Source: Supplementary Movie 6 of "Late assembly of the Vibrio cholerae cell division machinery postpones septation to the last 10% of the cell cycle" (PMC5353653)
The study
The authors tag division proteins and pole markers of V. cholerae, a comma-shaped bacterium, with fluorescent proteins and use snapshots and time-lapse microscopy on agarose pads to time when each one reaches the division site during the cell cycle.

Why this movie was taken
It compares two markers in the same cells when HubP, a cell pole protein, is overproduced from an arabinose promoter. The two stacked panels appear to be the same field: red on top, most likely mCherry-SPOR, a periplasmic domain that binds the bare glycan strands made during septation, and green below, most likely the HubP fusion (probably HubP-YFP). The dark shape is the cell. The panels carry no labels, so the colour assignment is inferred. Whether cephalexin, which blocks constriction, was added is not clear. Cells were filmed at 30 °C in minimal medium (generation time about 80 min). The file has 26 frames; no clock or scale bar is visible in the frames shown, and the interval is not stated for this movie.

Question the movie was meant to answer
When HubP is overproduced, where do it and the SPOR domain appear along the cell over time, and how does their timing compare?

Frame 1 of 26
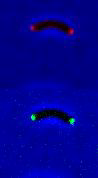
This is a single comma-shaped Vibrio cholerae cell, a Gram-negative bacterium that grows along its length and divides by building a septum near midcell. There, FtsZ organises the machinery that makes new peptidoglycan, and amidases trim the stem peptides to help split the wall. The trimming leaves bare glycan strands, which the periplasmic SPOR domain binds, so SPOR reports septal wall remodelling. HubP spans the inner membrane. In other work, its periplasmic LysM region helps target it to poles and late division sites, and its cytoplasmic part anchors partners such as ParA1, which positions the chromosome I origin, and chemotaxis and flagellar regulators. HubP reaching the septum therefore prepares the two new poles. The experiment asks whether overproduced HubP gets there before, with or after SPOR.

The cell now appears to be before visible septation: its body is smoothly curved, without constriction, and neither marker has a focus at midcell. The presumed HubP fusion forms a compact, bright focus at each pole, so even in excess it remains strongly polar. The presumed SPOR signal is also polar but weaker against a faint signal along the body. It probably reflects glycan left from earlier divisions, although bleed-through from HubP cannot be excluded.

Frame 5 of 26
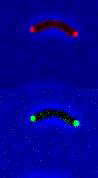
The cell is elongating ahead of visible septation: its contour grows steadily by about 13%, carrying the HubP foci apart, while the body keeps its curve and shows no constriction. In rod-shaped bacteria like this one, MreB-guided synthases insert new peptidoglycan into the side wall while the polar caps stay largely inert. The HubP foci are therefore probably carried apart with the old poles as wall is added between them. If growth matches the 80 min generation time, this interval lasted on the order of 10 to 15 minutes.

HubP stays concentrated at both poles, and the sparse specks along the body form no stable midcell focus, so the excess protein has not visibly spilled over to the future division site. The SPOR signal along the body roughly doubles by frame 4 but remains diffuse, and SPOR at the poles brightens by about half or slightly less. That probably reflects more reporter in the periplasm, although display scaling could contribute, because the polar HubP foci also brighten. Without a band it gives no evidence of septal glycan processing. Neither marker has yet arrived first.

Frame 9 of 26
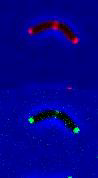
The cell has begun septal wall remodelling: SPOR gathers abruptly into a band about halfway between the poles, barely detectable at frame 6, past half of its frame 9 strength at frame 7, and still building through frames 8 and 9. Bare glycan is therefore probably accumulating there as the division machinery builds septal wall and amidases strip its stem peptides. The cell lengthens by another 12% and bends a little more sharply around the band, but no clear constriction is visible, so remodelling is detectable before obvious narrowing.

HubP stays mostly at the old poles, and at frames 7 and 8 its midcell signal is no higher than before the SPOR band formed. Only at frame 9 do faint HubP patches appear at the cell edges beside the band, as expected if a membrane protein were starting to collect around the septum. This suggests that SPOR leads by about two frames even with excess HubP, although an arrival too weak to rise above the noise could have been missed. Because SPOR appears here without matching HubP, bleed-through cannot explain its midcell band.

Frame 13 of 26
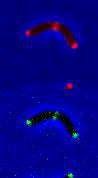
The cell is adding HubP to a division site that SPOR already marks. HubP, confined to faint edge patches at frame 9, already spans the cell width at frame 10, weakens by about half at frame 11, and rebuilds by frames 12 and 13, level with the persistent SPOR band. SPOR therefore leads even with excess HubP, but by only two or three frames. HubP probably recognises a feature of the maturing septum, perhaps wall or membrane shape, or a division protein partner. Abundance may still matter: in a companion movie of the same paper, apparently without overproduction, a SPOR band stood for 12 to 17 frames before HubP joined it. Weaker labelling there could hide some of the earlier signal.

The old-pole HubP foci become dimmer while polar SPOR stays bright, so bleed-through is a less likely source of the polar SPOR. HubP may be redistributing to midcell, though bleaching could also dim the foci.

Both halves lengthen similarly, by about a tenth along the curve, so growth continues while the septal site matures. The bend sharpens, but no clear constriction is visible, consistent with early septation or a cephalexin block.

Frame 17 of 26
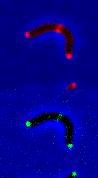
The cell holds its division site without progressive constriction while growth continues. Each half lengthens by roughly 14%, and the SPOR band stays midway between the poles, so septal bare glycan probably persists there. HubP remains across the same site but does not build after frame 13: it fluctuates through frame 16 and by frame 17 is about half its frame 13 level. Recruitment therefore looks limited even though HubP is overproduced. Still no clear constriction appears, which fits a slow early septum or blocked septal synthesis.

The old-pole HubP foci are bright again at frames 14 and 15, then dimmer by frame 17. Such up-and-down change is more like focus or noise than one-way redistribution to midcell or steady bleaching.

The body curls toward a right angle, with the sharpest bend beside the band, within one half, so the septum is not acting as a simple hinge. In other work, the periplasmic filament protein CrvA biases wall growth to curve V. cholerae (PMC7695739); that could contribute here, as could resistance from the agarose pad.

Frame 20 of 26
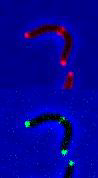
The cell is keeping a wall-remodelling site that HubP now occupies more steadily, while growth outpaces any visible division. HubP crosses the SPOR-marked site in every frame and recovers part of its earlier strength, with brighter patches at the cell edges. That is what a membrane-bound ring seen from the side would give, and SPOR is also edge-weighted by frame 20. HubP at midcell amounts to roughly two-fifths of one polar focus, so most of the excess still sits at the poles; septal binding sites, such as mature septal wall or a partner protein, may be limiting.

The contour lengthens by roughly 9%, with the band still near the middle, and the body shows no definite narrowing. Persistent bare glycan without constriction increasingly fits a stalled septum, possibly from cephalexin, though slow division remains possible.

The half that hung straight now curves inward. A neighbouring cell's pole, also marked by both reporters, approaches but does not visibly touch it, so direct pushing is unlikely; asymmetric wall growth or pad adhesion could contribute.

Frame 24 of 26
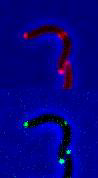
The cell keeps elongating without dividing, and its growth now carries one pole past the neighbour's. The two tips draw level at about frame 22 and lie side by side from frame 23, probably touching. Each half gains roughly another tenth, leaving the SPOR band near the middle. Near the neighbour the cell straightens to lie alongside it, so contact may now guide its shape, although it was already curling before they met.

SPOR still marks a dense midcell patch, only slightly weaker in frames 23 and 24, so bare glycan probably persists, yet no definite constriction follows. That further supports a stalled septum. HubP spans this site strongly through frame 22, shrinks to edge patches at frame 23, and leaves mainly an outer-edge patch at frame 24, with about half the frame 22 signal. Its occupancy is therefore less steady than it seemed at frame 20. Loss from the septum is possible, but the old-pole HubP foci dim somewhat in the same frames, so focus or noise could account for part of the drop.

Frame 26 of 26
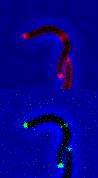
The cell ends the movie undivided, with its septal site still marked by both reporters but more weakly. SPOR remains in a patch near the middle, by now about a fifth weaker than at frame 22 and somewhat broader, so bare glycan probably persists in smaller or more spread-out amounts. HubP shows weak patches across the cell width in frame 25 and at both edges in frame 26, but stays near half its frame 22 level. Because the old-pole foci lose much less, partial loss of HubP from the septum is plausible, though focus could contribute.

The cell lengthens by about 7% more, and its tip slides along the neighbour as the neighbour's pole advances the opposite way, so both are probably growing. Still no definite constriction follows, about 19 frames after SPOR first marked the site. Companion movies of the same paper show filaments with several marked but undivided sites. In other work, cephalexin blocks V. cholerae constriction while FtsK still reaches midcell (PMC4177673). A drug-blocked septum is therefore likely, though the treatment is not stated.

Overall, SPOR reached midcell two to three frames before HubP. Overproduction did not reverse that order, but the lag is much shorter than in the companion HubP movie, so HubP abundance may advance detectable arrival once septal remodelling has begun.

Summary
V. cholerae* elongates by inserting side-wall peptidoglycan, then switches to septal wall synthesis near midcell, where amidases expose the bare glycan that SPOR binds (PMC6895207). HubP marks the poles and, later, the septum that becomes two new poles. At frame 1 this cell has HubP and weaker SPOR at both old poles and neither at midcell. SPOR jumps up at midcell at frame 7 and forms a strong band by frame 9, when HubP first shows as faint patches at the cell edges. HubP spans the site from frame 10, fluctuates, and falls to about half strength after frame 22, when SPOR also weakens slightly. The cell doubles its contour length by frame 26, curls, and slides beside a neighbour, but never clearly constricts. Real times are unknown. If growth matched the 80 min generation time, the movie spans roughly 80 min, about 3 min per frame, and the SPOR band persists for about an hour. That, with undivided filaments in companion movies, makes a cephalexin-blocked septum likely, although the treatment is not stated.

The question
The movie answers this well for order and partly for timing. Overproduced HubP stays mainly at the old poles and joins SPOR at one site near midcell, with no stable accumulation elsewhere. SPOR is detectable first, at frame 7, and HubP follows at frames 9–10, perhaps 6–10 min later if the growth-based estimate holds. Frames 7–9 show the difference best; frames 10, 13 and 22 show both markers at the same site. So excess HubP did not arrive ahead of septal glycan remodelling. In Movie 5 of the same paper, which appears to show the same markers without overproduction, HubP joined the first SPOR band 12–17 frames after SPOR, so excess HubP may shorten the lag. The limits are one cell per condition, inferred marker identities and unstated intervals. HubP is also weaker in Movie 5, which could delay its detection there, although the lag remains when midcell HubP is compared with its own poles.

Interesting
First, SPOR persists at the old poles throughout, even when polar HubP dims around frame 13. Polar wall may retain bare glycan from earlier divisions, or the reporter may collect in polar periplasm. I am fairly sure of the pattern, unsure of the cause. A SPOR mutant unable to bind glycan, and amidase mutants, would separate these.

Second, HubP follows SPOR within two to three frames here but after a long delay in the companion movie. More HubP may fill a low-affinity septal site sooner, or simply make early binding visible. Yet midcell HubP stays at roughly two-fifths of a polar focus for much of the movie and does not build after frame 15, so binding sites may be limited. Confidence is moderate because the signal is noisy and each condition is one cell. Arabinose titration with many cells would test the timing and saturation, and photobleaching would test exchange with the poles.

Third, one half curls beside the septal band before visible contact, then straightens along the neighbour by frame 26. Asymmetric wall growth, pad adhesion and later contact could each contribute. The shape change is clear, its cause a guess. Fluorescent D-amino acid labelling, *crvA* deletion and isolated cells in microfluidic channels would help.

